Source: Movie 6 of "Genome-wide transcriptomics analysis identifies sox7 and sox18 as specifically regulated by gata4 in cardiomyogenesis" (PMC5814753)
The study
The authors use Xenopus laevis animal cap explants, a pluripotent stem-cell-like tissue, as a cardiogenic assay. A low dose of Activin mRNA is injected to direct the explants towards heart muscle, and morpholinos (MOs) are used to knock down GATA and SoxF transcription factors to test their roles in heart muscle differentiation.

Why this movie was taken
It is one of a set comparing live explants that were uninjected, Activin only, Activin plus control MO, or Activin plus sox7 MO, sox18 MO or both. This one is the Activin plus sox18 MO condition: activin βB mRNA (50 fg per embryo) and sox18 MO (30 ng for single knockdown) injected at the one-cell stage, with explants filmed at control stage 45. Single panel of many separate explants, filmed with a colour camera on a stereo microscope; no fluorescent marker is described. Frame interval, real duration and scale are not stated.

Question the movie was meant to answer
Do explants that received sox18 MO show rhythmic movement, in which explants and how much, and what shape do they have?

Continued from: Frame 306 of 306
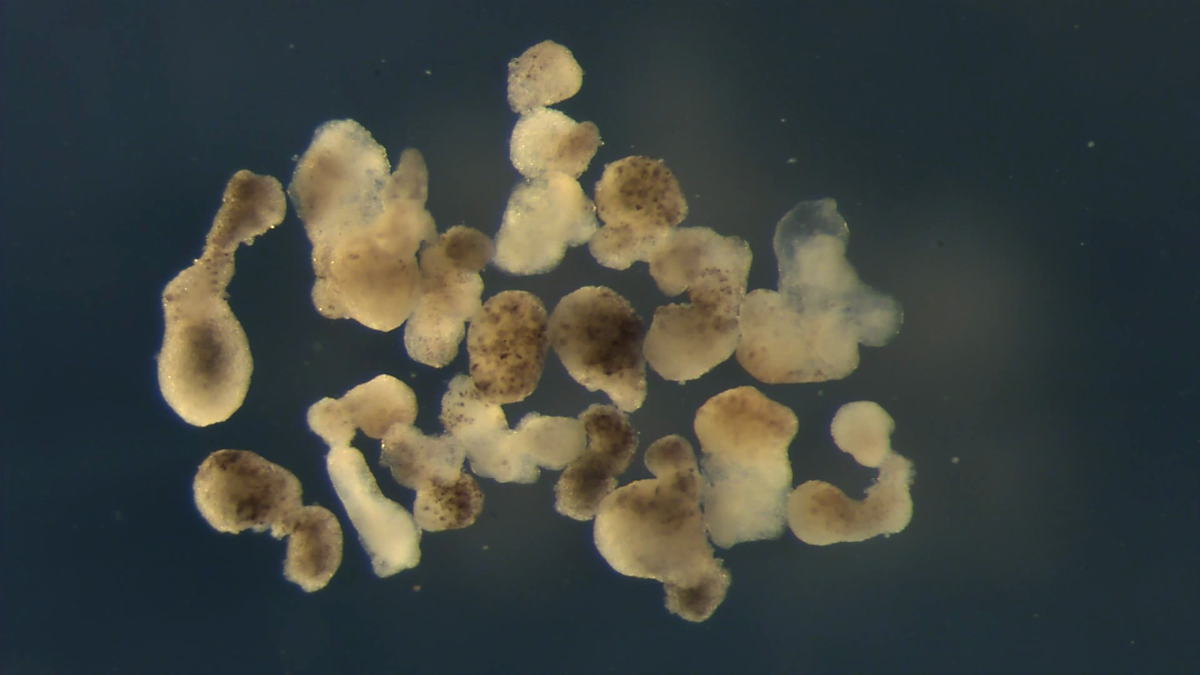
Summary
These animal cap explants carry activin βB mRNA, which can signal through Smad2/3 to turn pluripotent cells toward heart muscle, and a MO against Sox18. From frame 1 they are already lobed, waisted, elongated or vesiculated, so their morphogenesis preceded filming. Two of roughly twenty then beat repeatedly. A small dark lobe on the freckled explant beside the large lobed one jerks outward five times, starting near frames 17, 78, 132, 192 and 250, and pulls the far end of its own explant a few frames later. The side bud of the pale explant at the foot of the column of three draws in four times, starting near frames 12, 92, 183 and 279. Their unlike intervals imply independent pacing. The rim of the large lobed explant dips slightly at frames 104 and 228, possibly a third, very slow patch.

The pear-shaped explant moves without beating: it turns by about 3 degrees and slides as one body, its bulb travelling about an eighth of its width, fastest around frames 120 to 200, then nearly stops. Elapsed time is unknown.

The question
Yes, rhythmic movement is present, but little of it. Two explants are clear, a third is possible, and the strokes are small: the bud's wall retracts by about a tenth of the bud's width and the dark lobe moves less. Beats are local, leaving most explants still. Shapes are mostly irregular: lobed, waisted or elongated, some with translucent vesicles, a few nearly round.

In the companion films at least four sites or explants beat with their own rhythm in the Activin-only group and again in the control MO group. Rhythmically moving tissue covers roughly 4% and 8% of the explant area there, against about 1% here, 2% with sox7 MO and under 1% with both MOs. This fits reduced beating after Sox18 knockdown, not abolition. One film per group, and possible differences in magnification and focus, make this a rough comparison; cardiac markers would show whether less muscle forms or it contracts less.

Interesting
1. The dark lobe keeps a steady rhythm (54 to 61 frames between strokes), whereas the pale bud's intervals lengthen from 80 to 91 to 96 frames at undiminished stroke size. The bud may contain fewer or less mature pacemaker cells. Confidence is high for the intervals, low for the cause. Longer filming with a calcium indicator would show whether pacing or calcium release slows.

2. Some contraction survives the sox18 MO. Other SoxF proteins may cover for Sox18, as they partly do in mouse retinal vessels (PMC4667919), or knockdown may be incomplete. Confidence that some beating survives is high; either explanation is a guess. Titrating the MO, a second non-overlapping MO, and rescue with MO-resistant sox18 mRNA would test them.

3. The pear-shaped explant turns slowly as a rigid body. In the companion film uninjected caps drift and turn far more, and ectodermal aggregates are known to grow epidermis with multiciliated cells (PMC6994656), so cilia are a plausible motor, with medium flow the alternative. Confidence is high for the movement, moderate at best for the cause. Tracking beads near the surface, acetylated tubulin staining and filming fixed explants would separate them.

